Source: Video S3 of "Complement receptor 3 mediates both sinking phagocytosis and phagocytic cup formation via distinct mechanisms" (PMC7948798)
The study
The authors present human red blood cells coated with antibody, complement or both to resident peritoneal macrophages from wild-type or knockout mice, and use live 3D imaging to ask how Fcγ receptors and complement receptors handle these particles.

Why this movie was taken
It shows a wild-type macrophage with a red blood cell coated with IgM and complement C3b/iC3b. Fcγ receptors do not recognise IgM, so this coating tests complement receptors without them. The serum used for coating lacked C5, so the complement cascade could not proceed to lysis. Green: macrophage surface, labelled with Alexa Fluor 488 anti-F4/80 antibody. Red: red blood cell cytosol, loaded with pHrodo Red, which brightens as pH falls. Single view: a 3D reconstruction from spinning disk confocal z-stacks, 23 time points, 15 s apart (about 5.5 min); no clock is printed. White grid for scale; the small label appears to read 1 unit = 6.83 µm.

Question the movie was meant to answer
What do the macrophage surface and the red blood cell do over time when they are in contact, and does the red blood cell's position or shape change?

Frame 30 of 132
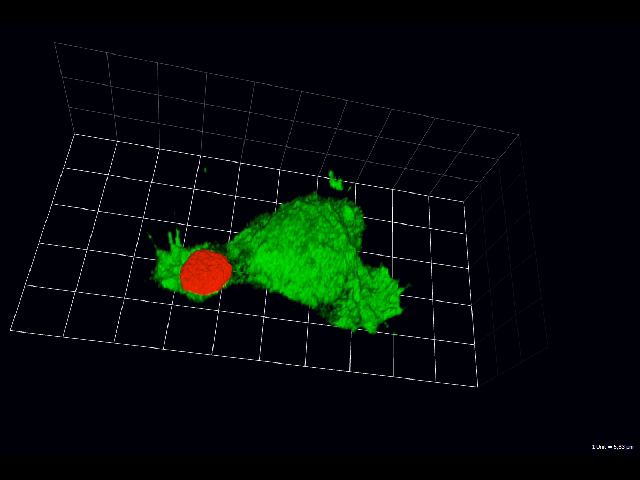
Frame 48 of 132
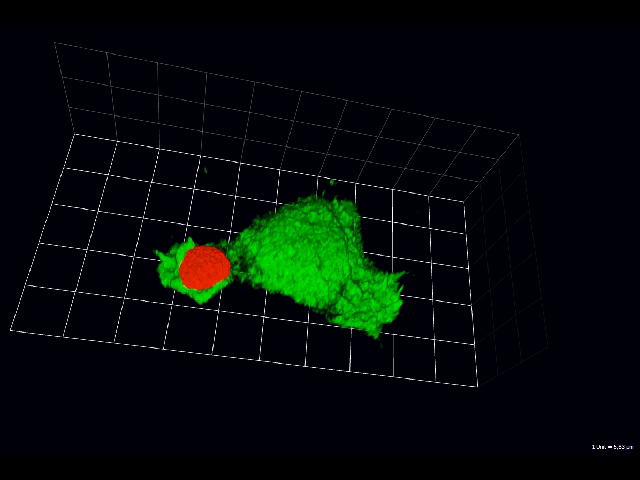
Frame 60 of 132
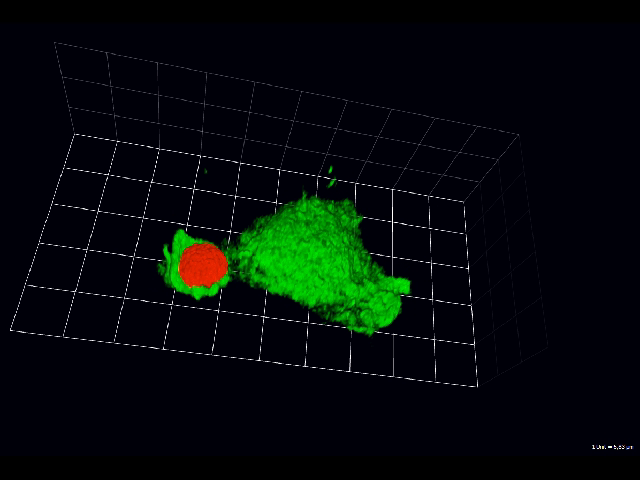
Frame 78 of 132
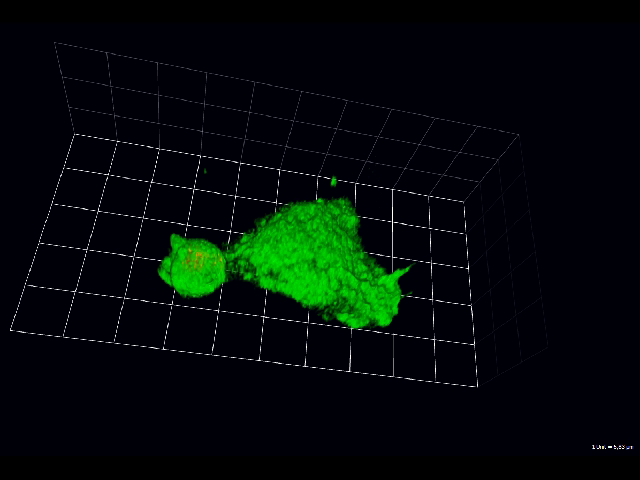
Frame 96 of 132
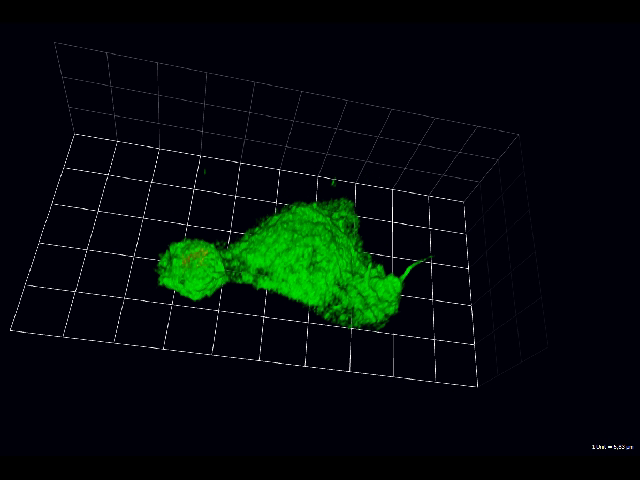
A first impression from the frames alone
Slow collar building, then sudden closure of a membrane sheet over a complement-coated target. Seen: for about 2.5 min the macrophage only builds lips, folds and a collar. Between frames 68 and 72, about one 15 s time point, F4/80-labelled membrane crosses most of the exposed face, and by frame 78 it covers the rest. Established: complement uptake was classically described as sinking, although later work found protrusions and cups. Inference: closure behaves like a switch, perhaps once CR3 engagement, integrin activation or freed membrane reaches a threshold. Slow growth on the hidden side could make the last step look more abrupt than it is.

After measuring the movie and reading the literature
Membrane sheet rolls over a red cell
In one recorded event, a mouse macrophage raised a membrane sheet beside a complement-coated red blood cell and rolled it over the cell in about 45 seconds, an event the authors already describe; images every 15 seconds cannot show whether the sheet sped up.

The event is real, in one cell and one uptake event. A macrophage builds a collar beside a complement-coated red cell and then covers it. Each 15 s time point is held for six frames, so frames 68 to 72 are one step. Exposed red area is 1665 px at 315 s, 1360 at 330 s, 461 at 345 s and zero at 360 s. Half of the visible face goes in one step; the whole visible closure takes about 45 s.

Whether this is a switch cannot be settled, and the movie gives no positive support for one. I compared models of an edge sweeping over a ball. Closure within a single step is excluded, with an error of at least a quarter of the face. A constant sweep fits to within 1 to 6%, depending on the reference area. Against my first reading, acceleration or a slow-then-fast sweep fits as well or slightly better. Geometry alone can make a steady edge look abrupt, but it has not been shown that speed was steady.

The authors' side views of this same cell add what the oblique movie hides. They show a low mound at 255 s, an upright sheet taller than the target at 315 s, and a sheet curled over the top at 345 s. The sheet was therefore extended before the final step. By eye, it rose at less than half of the later sweep speed, so some acceleration remains possible.

Other movies give limited help. An IgG-coated target in Video S1 has a similar curve: 3214, 2855, 2106, 580 and 0 px at 15 s steps, and the same models fit it with the same ambiguity. In Video S6 one target closes more slowly and its neighbour stalls before closing, partly hidden. Video S5 is gradual squeezing and Video S13, a DAP12 knockout, slow squeezing; Video S10 hides the target. No other wild-type complement movie was among those opened.

The paper already reports the finding. Its legend says the protrusion rolled over this cell, the Results cite this movie for rolling ruffles, and Figure 12 draws the step. Figure 11D finds no significant difference in cup ingestion times between IgG and IgM/iC3b. The authors' knockouts implicate Syk and its adaptors in the ruffles. CR3 thresholds, integrin activation and membrane supply are not measured in the movie and remain untested as triggers. What this report adds is a coverage curve for one event and a caution about reading speed from one viewing angle.

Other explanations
1. Slow then fast closure, including a threshold or switch: about 15%. For: wait of at least 2 min; two-speed and accelerating fits are as good or better; the second S6 target plateaus near 600 px and then drops to 149, though it is partly hidden by its neighbour. Against: single-step closure is excluded in S3 and S1 (errors at least 0.26 and 0.345); the sheet was already up at 315 s. A CR3-specific cause is untested, and S1 shows a similar area curve with an IgG target. 2. Opacity or display effect: about 5%. XZ sections show sheet then roof independently; red specks through green at frames 72-84 only blur the edge. 3. Loose ruffle over an unwrapped target: open at 345 s, when a slight gap may be present; the target is enclosed by 1110 s, so the moment of sealing is unknown. 4. Splice or repeat: no sign; changes come every 6 frames, 0.959 and 1.071 at the key steps against about 0.8-0.94 elsewhere.

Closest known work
PMC7948798 (source, opened passages and figures) is the nearest: same cell and same event, already described and drawn. PMC8191298 (opened, commentary): complement-linked ruffles can become cups; no closure kinetics. What is left as new is only a coverage curve for one event and the geometric caution. PMC2991294, PMC8355319 and PMC8585483 were seen as abstracts only (zipper model; ruffle closure in macropinocytosis; constriction in antibody uptake) and test none of this. A two-stage, slow-then-fast engulfment model is recalled from memory; the search did not return it, so it remains a lead that fits rival 1.

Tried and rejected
My first claim, that steady speed replaces the switch, was narrowed: accelerating and two-speed models fit S3 and S1 as well or better. S3 step angles were 3, 31, 62 and 62 degrees and S1 39, 33, 58 and 50, not perfectly uniform. Reference area matters: with 1796 px the constant-sweep error rises to 0.061. S6 targets were separated by watershed: target A about 1647, 1352, 1149, 858, 305 px, then 64, slower than S3; target B 1324, 1155, 860, 770, 634, 597, then 597, 528, 149, with a plateau that a constant sweep would not give, though partly occluded. Neither was fitted. S10 and S13 were viewed but not fitted. S5 was viewed only.

